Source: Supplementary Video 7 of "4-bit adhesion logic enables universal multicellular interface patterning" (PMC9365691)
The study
The authors engineer E. coli (MG1655) to display synthetic adhesins on the cell surface: a nanobody (Nb2) or the antigen it binds (Ag2). Colonies are seeded apart on soft agar and swarm towards each other; the authors study what happens where they meet.

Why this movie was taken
To look at the meeting region of two migrating swarms at cellular resolution. Epifluorescence wide-field time lapse, 20x objective, through soft agar, so out-of-focus haze is expected. Left panel ("Adhesion"): Nb2 cells with YFP, shown green, and Ag2 cells with RFP, shown red, a complementary pair. Right panel ("No adhesion"): control, cells without an adhesin (null) with YFP, shown green, and Ag2 cells with RFP, shown red. Overlapping green and red signal appears yellow. One frame every 2 min; the printed clock runs from 00:00 to 02:30 (read as h:min, from the frame interval). Scale bars 100 µm. Slow drift of the whole field comes from relaxation of the soft agar.

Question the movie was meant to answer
How do individual cells of the two strains move and distribute over time in the meeting region, and does this differ between the two pairings?

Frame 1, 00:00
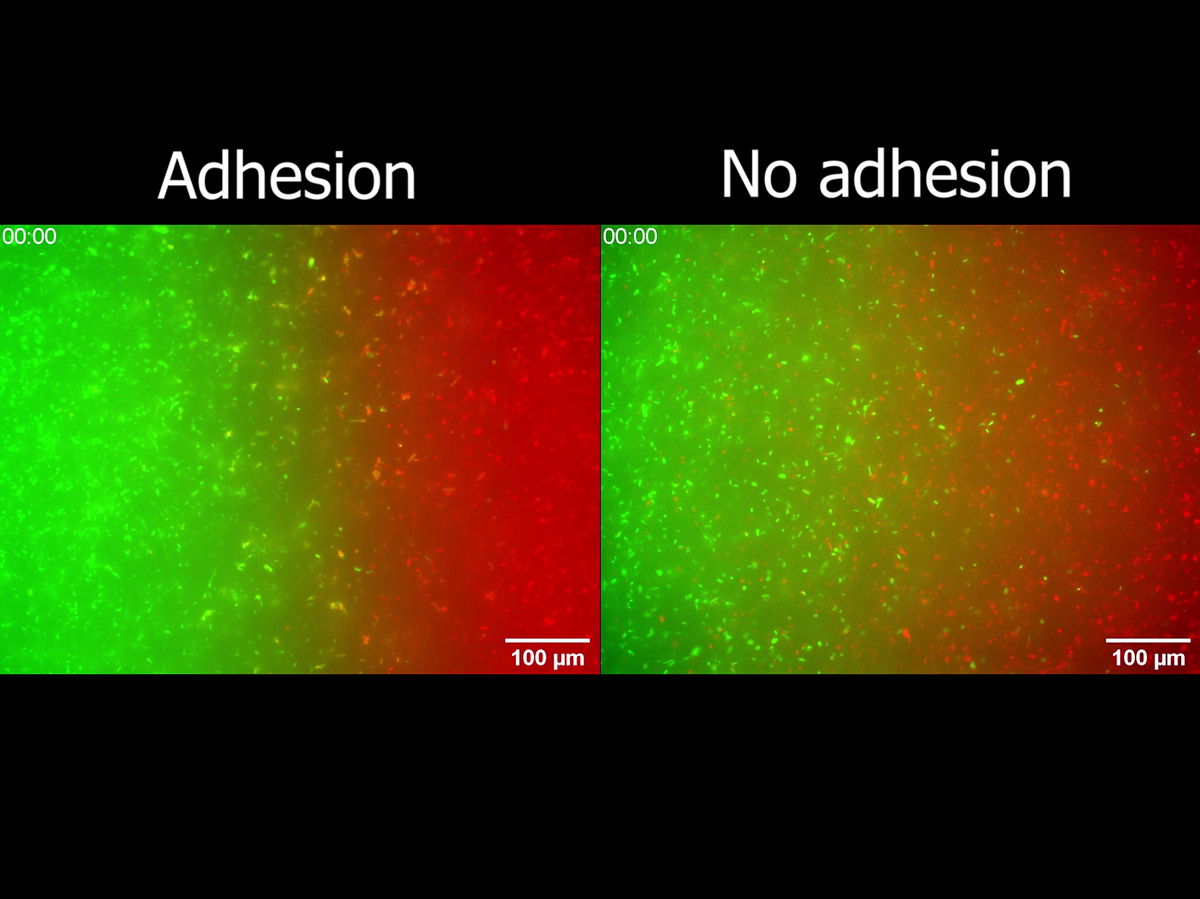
These E. coli spread through soft agar by flagellar swimming; in such gels, runs and tumbles biased by chemotaxis normally carry a growing population outward as it depletes nutrients. Each engineered cell also displays a surface protein: the nanobody Nb2 should grip Ag2 on a neighbour of the other strain, but not its own kind. Null cells have nothing for Ag2 to bind, so the control asks what two swarms do on meeting when they cannot stick together.

The swarms have already met in both pairings, so time zero is not first contact. The Nb2 and Ag2 populations remain largely separate, their YFP and RFP hazes giving way to each other across a narrow, dimmer zone. Small irregular clusters there, several carrying both signals, probably are mixed Nb2–Ag2 aggregates, although cells stacked at different depths could also overlap in wide-field. In the control, null and Ag2 cells interpenetrate: the close-up resolves mostly separate rods, with Ag2 cells scattered among null cells, and some null cells lie well inside Ag2 territory, so the transition is broad. This fits adhesion trapping cells where the strains meet, but one frame cannot show who is swimming or stuck; the coming frames must test that.

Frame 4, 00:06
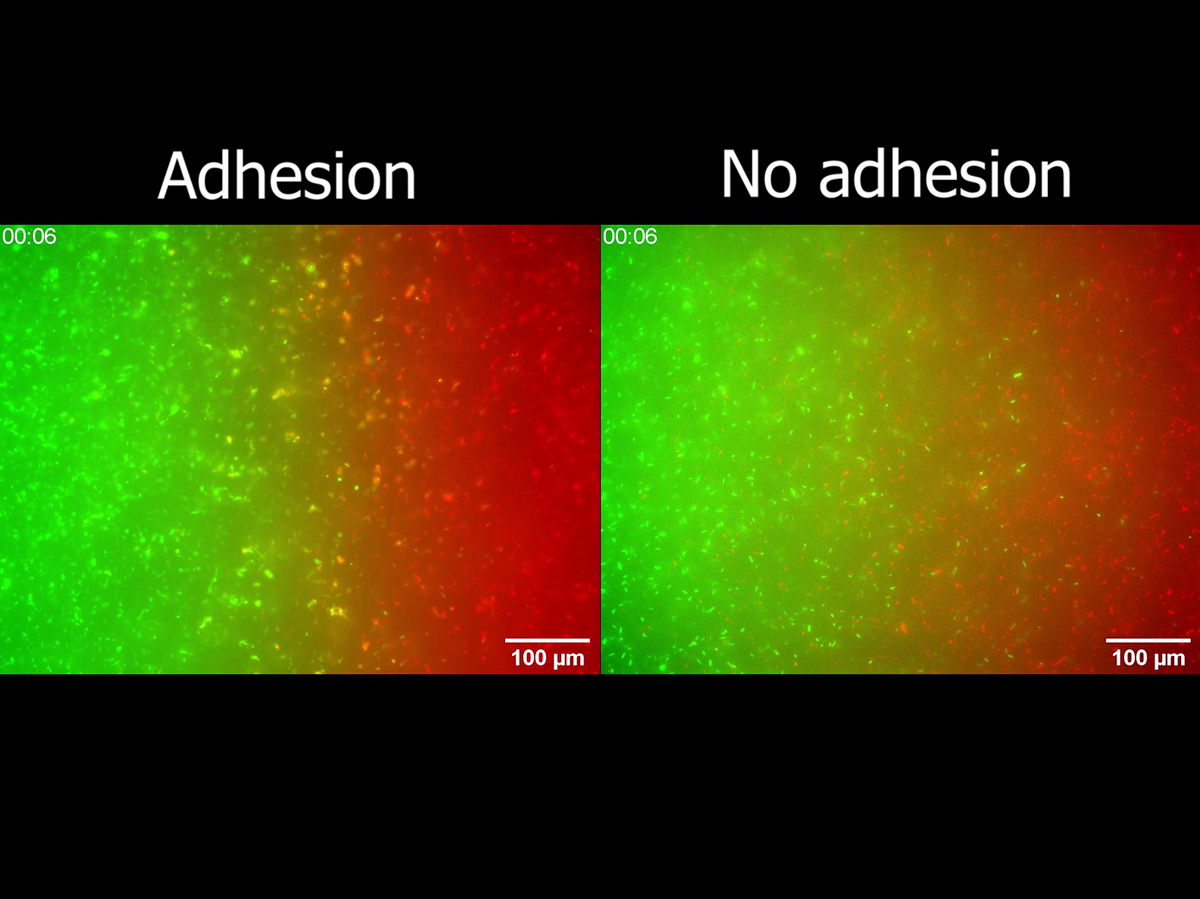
Where Nb2 and Ag2 cells meet, many are now held in place, which is the first direct support for adhesion trapping them. Several clusters keep their positions and rough shapes through these six minutes, and more of those in the contact zone carry both YFP and RFP, as expected if Nb2 binds Ag2 on arriving partners. The dim gap between the swarms is also filling with both signals, probably because cells keep coming in from each side, though a focus shift could contribute.

In the control, most null and Ag2 rods are redrawn every two minutes, but not all. Roughly a quarter of the brightest null rods and two-fifths of the brightest Ag2 rods are still in place one frame later, perhaps non-motile cells or cells lodged in the gel, so holding still is not unique to the adhesive pair. What the control lacks is clusters carrying both signals. Swimming E. coli typically cover tens of micrometres in seconds, so individual cells cannot be followed at this interval; many of the sharp rods are probably cells caught while paused in agar pores. Null YFP haze brightens as rods become less distinct, which could reflect more cells out of focus or focal drift.

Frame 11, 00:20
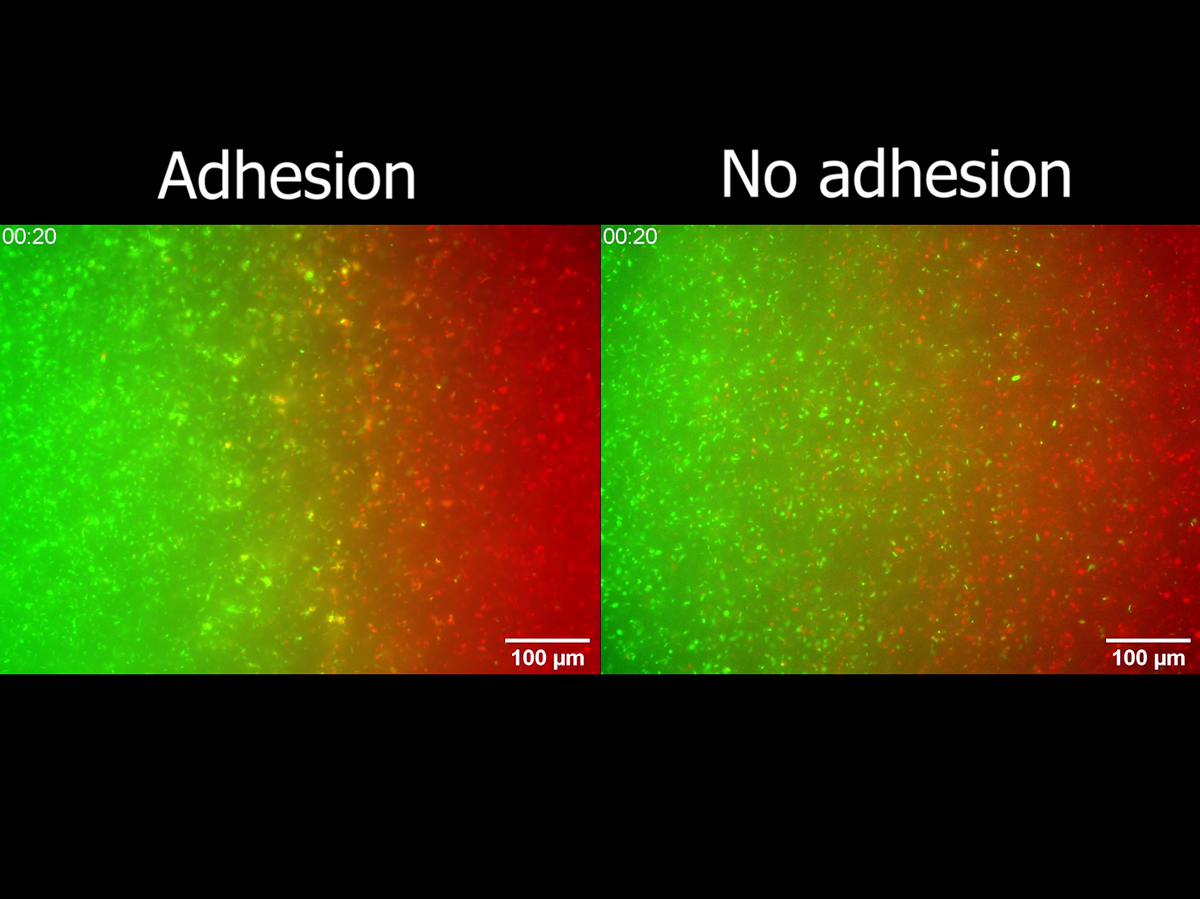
The Nb2–Ag2 aggregates now behave like lasting anchors: many mixed clusters along the contact zone keep their places and rough shapes for another 14 minutes, far longer than a swimming cell would stay put. That favours bonded cells over chance overlap in depth, probably because many nanobody–antigen bonds share the load and flagellar thrust cannot easily break them all. The clusters have not clearly grown. The dim gap is less distinct, so some cells or out-of-focus signal still fill it, yet the two populations keep their sides.

Null and Ag2 cells continue to reshuffle between frames as separate rods, with Ag2 cells scattered among null cells and no aggregates building up. One bright null-side body lodged in Ag2 territory stays fixed, so immobility alone does not prove adhesion. More rods are now resolved while the YFP haze has receded, so the earlier haze increase was temporary, probably from focus or cell depth; division could add only modestly in this time.

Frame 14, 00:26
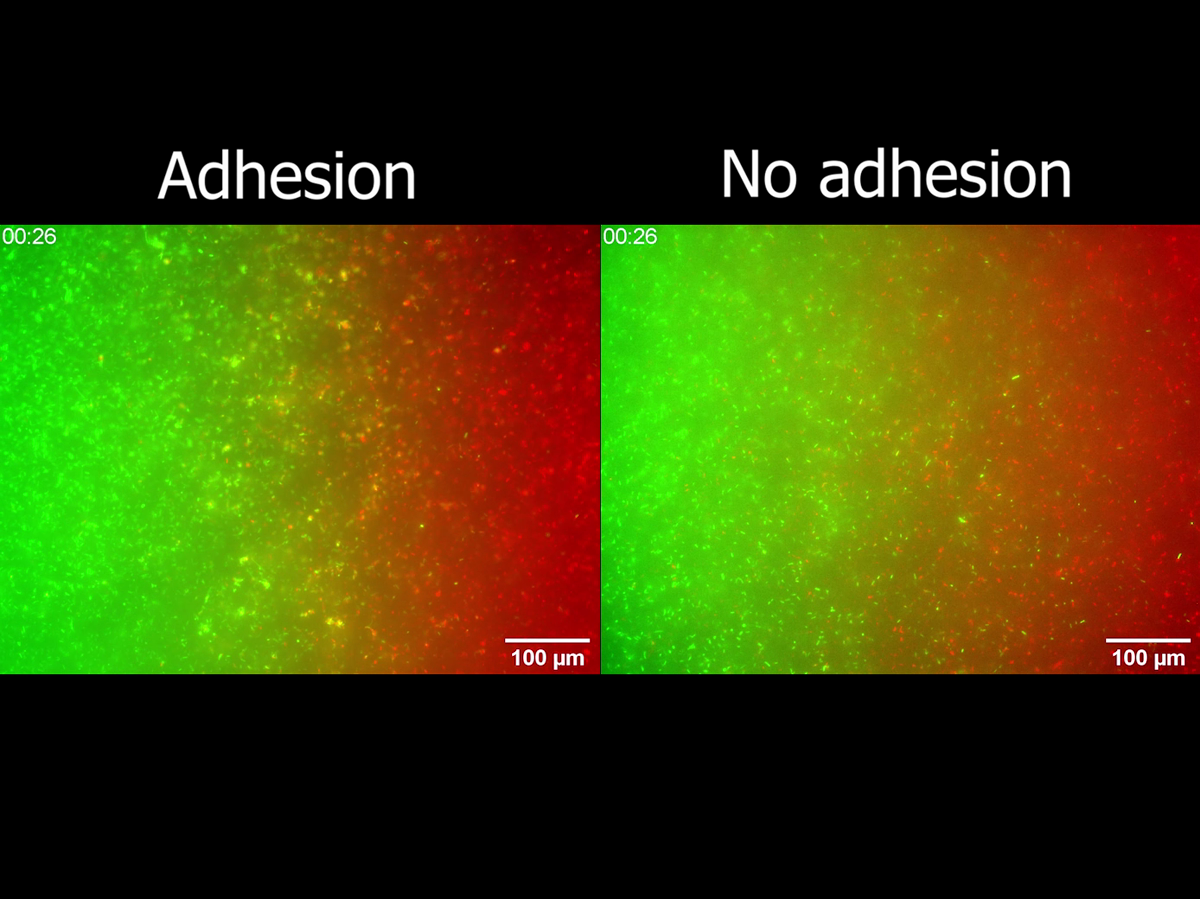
The Nb2–Ag2 contact zone keeps its bonded framework: several mixed clusters hold their places for another six minutes, while the smaller spots between them change. Clusters carrying both YFP and RFP now seem to dot a slightly wider band on the flank facing the Ag2 swarm. Nb2 cells may be getting caught on Ag2 cells there, but flicker and focus could produce a difference this small. The populations still keep their sides, so any cells that slip past the clusters are too few to blend the swarms.

Without a binding partner, null cells continue to change places as separate rods, and no lasting mixed clusters form. Resolved null rods become sparse while their YFP haze strengthens, first toward the upper part of their territory. Cells cannot grow or die that fast. Since rods elsewhere stay sharp, this is probably uneven gel relaxation shifting the focal plane, although null cells moving to another depth could contribute. The lodged null body among Ag2 cells remains fixed.

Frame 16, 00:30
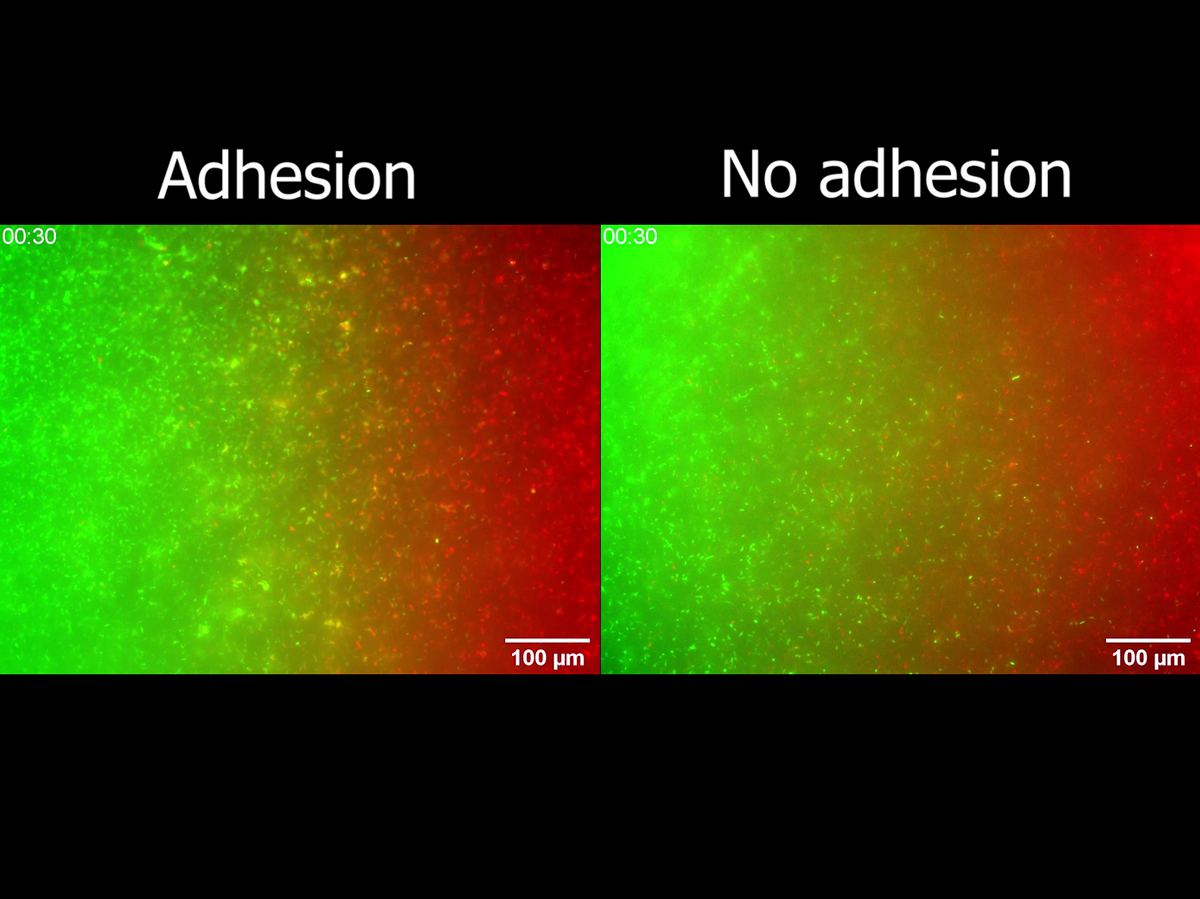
The bonded Nb2-Ag2 framework holds while its loose surroundings turn over. Several mixed clusters along the contact zone keep their places, with only small changes in outline and brightness that focus could explain. They show no clear growth, and the slight widening toward the Ag2 swarm suggested earlier does not progress. Capture of new cells may therefore be slow, or balanced by cells dropping out of view, and the two populations still keep their sides.

Null and Ag2 cells again reshuffle mostly as separate rods without building mixed clusters, while the lodged null body stays fixed. Null rods become more resolved at 00:28, then fade into strong YFP haze in the upper part of their territory by 00:30. RFP haze also strengthens across the field in upper Ag2 territory. The lodged body, lying between these two flanks, stays sharp and keeps its brightness, so a focal shift explains the change poorly there. More swimmers of both strains, above and below the focal plane, may be entering from outside the field, although uneven agar relaxation toward its edges remains possible.

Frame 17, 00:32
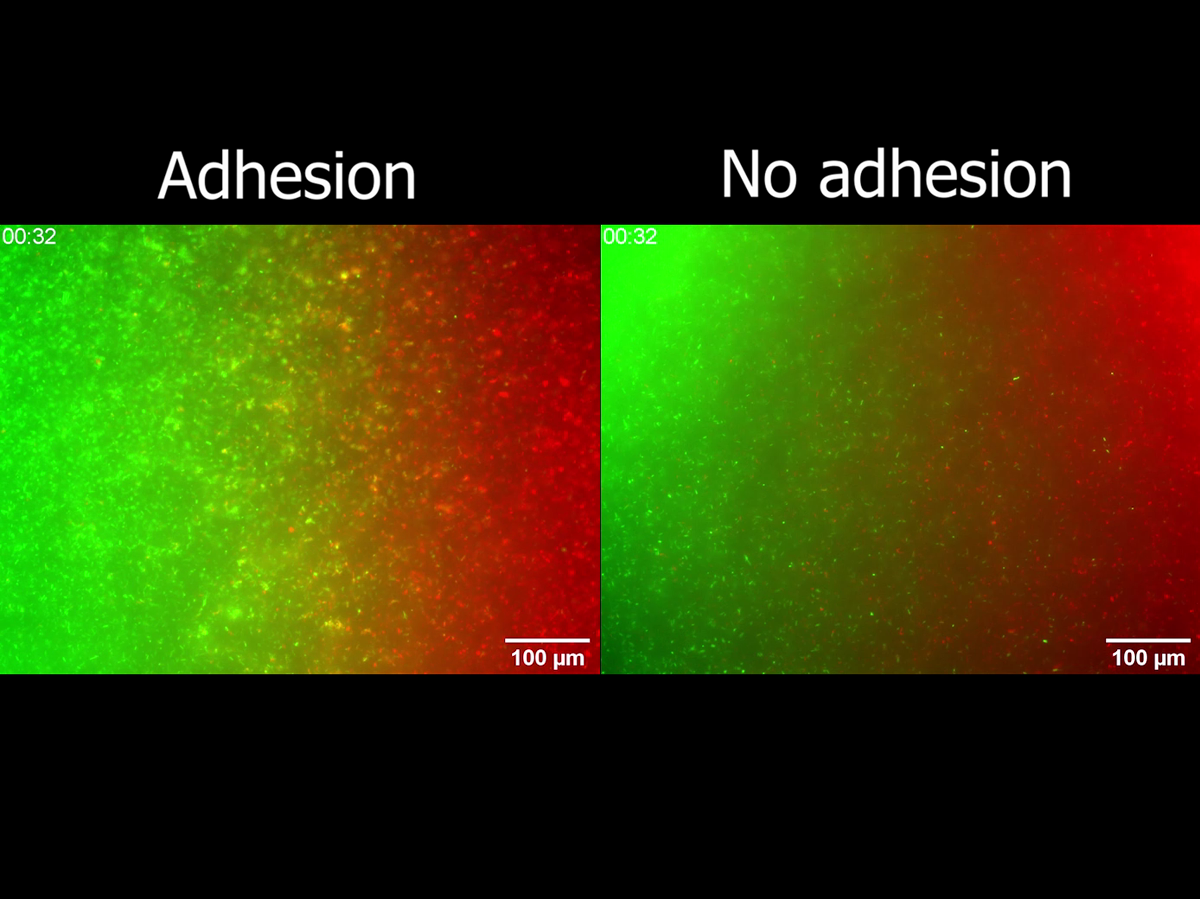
In the control, null and Ag2 cells look sparser in the imaged layer, but they have probably neither left nor separated. The lodged null body has not moved and stays sharp, yet its own signal falls by about a third, roughly as much as the YFP and RFP haze around it. An immobile cell cannot dim by swimming away, and cells do not lose their fluorescent protein in two minutes, so less light per cell is probably being collected or displayed. Haze in the upper outer part of each territory stays almost as bright as before despite that loss, so both strains have probably become denser there, out of focus. Ag2 cells still lie scattered among null cells without lasting mixed clusters.

Nb2 and Ag2 cells remain anchored: several mixed clusters keep their places along the contact zone. Many spots look softer and larger on both flanks, so this is probably defocus, not capture of new partners.

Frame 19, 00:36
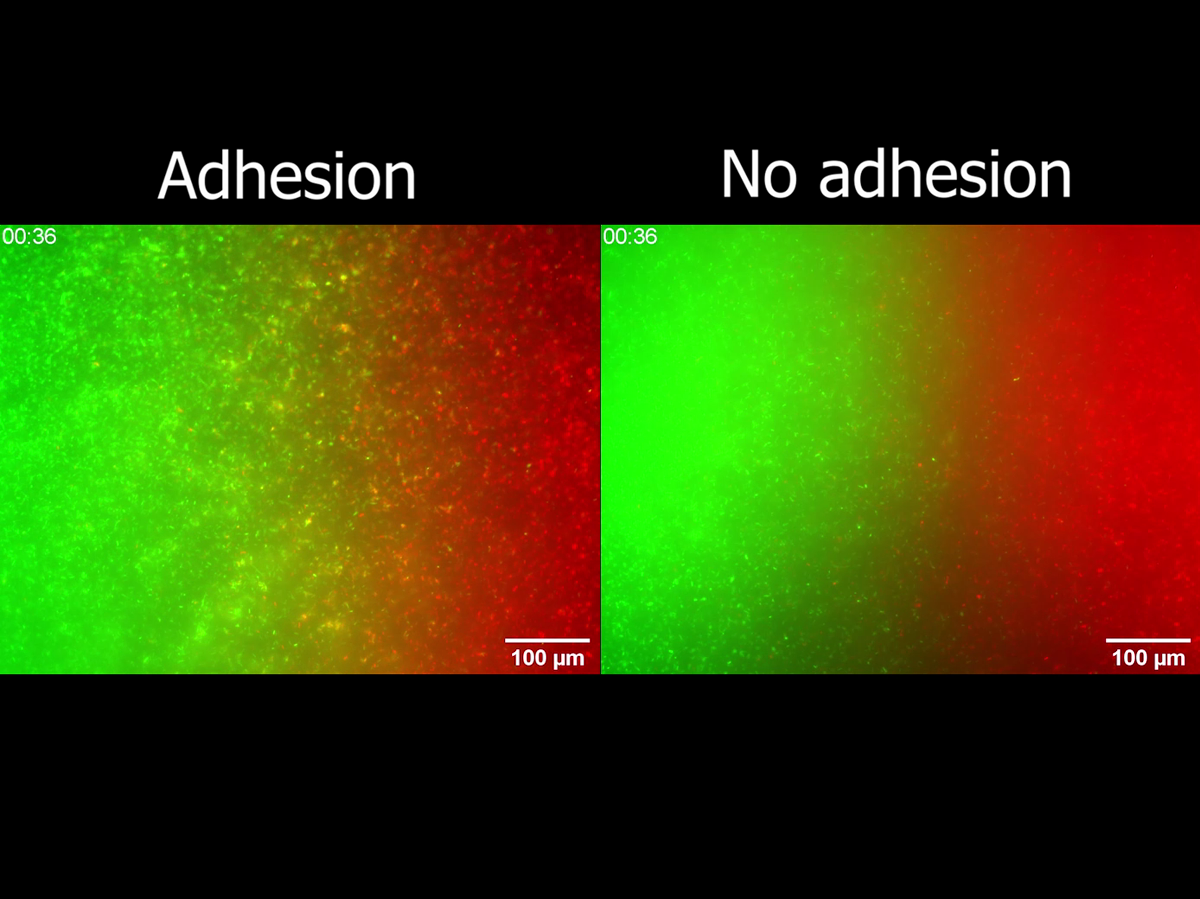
A dense group of null cells and another of Ag2 cells now seem to be entering the control's meeting region from outside. YFP and RFP haze first holds the upper outer corners, then by 00:36 spreads down both flanks and inward together. The lodged null body stays in place and sharp but at less than half its 00:30 brightness, so flank haze brighter than before suggests at least twice as many cells in depth there, far too fast for growth. Uneven light collection remains possible, but a second chemotactic band fits: *E. coli* bands can follow one another at different speeds, presumably consuming different compounds (PMC5988668), and a low-magnification movie from the same study shows a denser ring reaching the midline about an hour after a faint first one. The unmixed newcomers narrow the transition between strains from about 480 µm at 00:24 to 260 µm. Cells already there have not sorted: Ag2 rods still lie among null cells, and no mixed clusters build up.

Nb2 and Ag2 cells keep their bonded framework, with several mixed clusters still in place along the contact zone. Many spots regain compact outlines by 00:36, supporting defocus rather than partner capture as the cause of their earlier swelling. The clusters show no clear growth, and the populations keep their sides.

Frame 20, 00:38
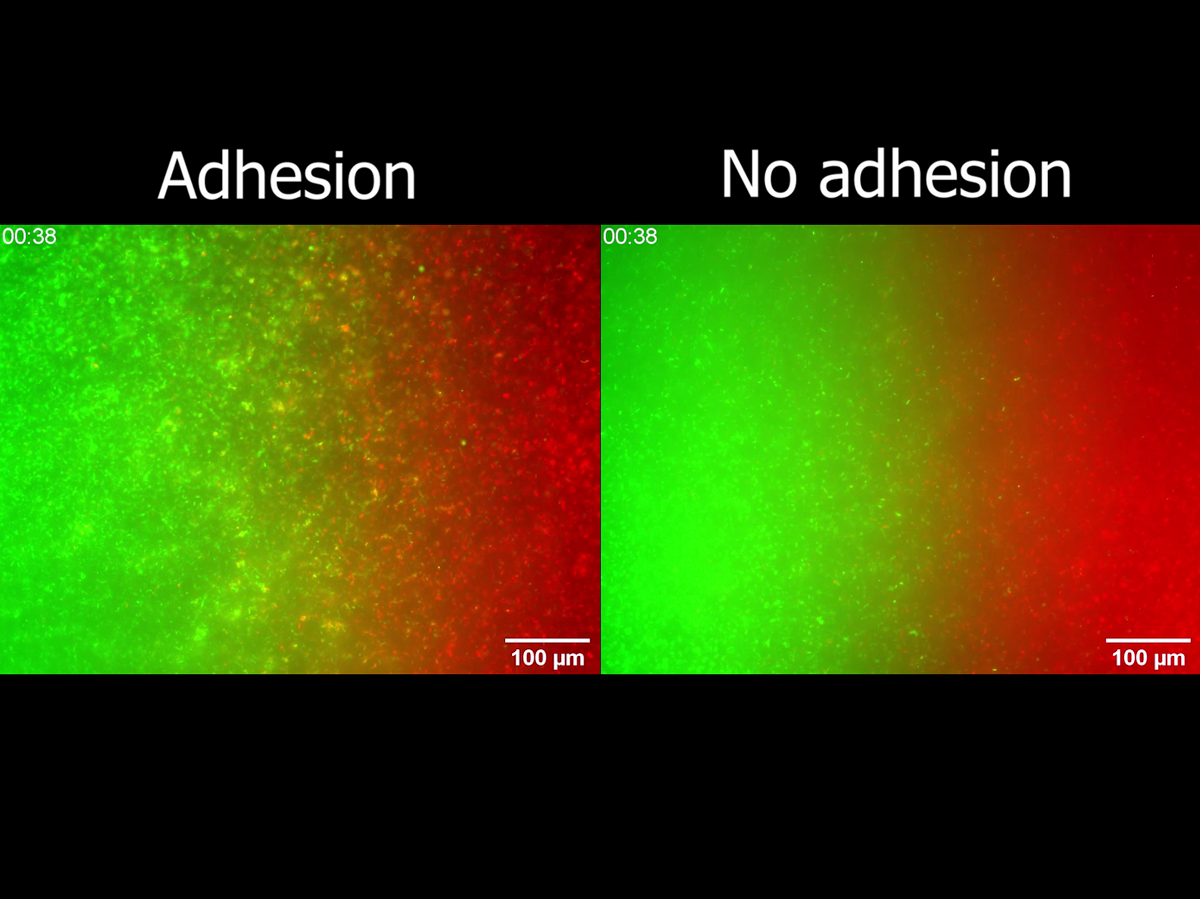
Null and Ag2 cells are probably sweeping along the control's contact zone in paired chemotactic bands. The brightest YFP and RFP haze, in the upper outer corners and then halfway down the flanks earlier, is now low in both territories, having shifted about 150-170 µm in two minutes. That apparent speed of about 1.3 µm/s is far too fast for growth. Dense rings in the study's low-magnification movie expand at about 1 µm/s, and a curved front crossing the contact zone obliquely would appear somewhat faster. The lodged null body keeps its place and stays sharp, which argues against a focal shift, although uneven illumination or gel relaxation remains possible. Individual rods are mostly redrawn, with Ag2 cells scattered among null cells and no lasting mixed clusters.

Nb2 and Ag2 cells show no comparable sweep of haze. Several mixed clusters hold their places along the contact zone, some slightly softer, probably from defocus. The two fields may simply show different stages of swarm arrival, so this absence does not tell us that bonds prevent collective movement.

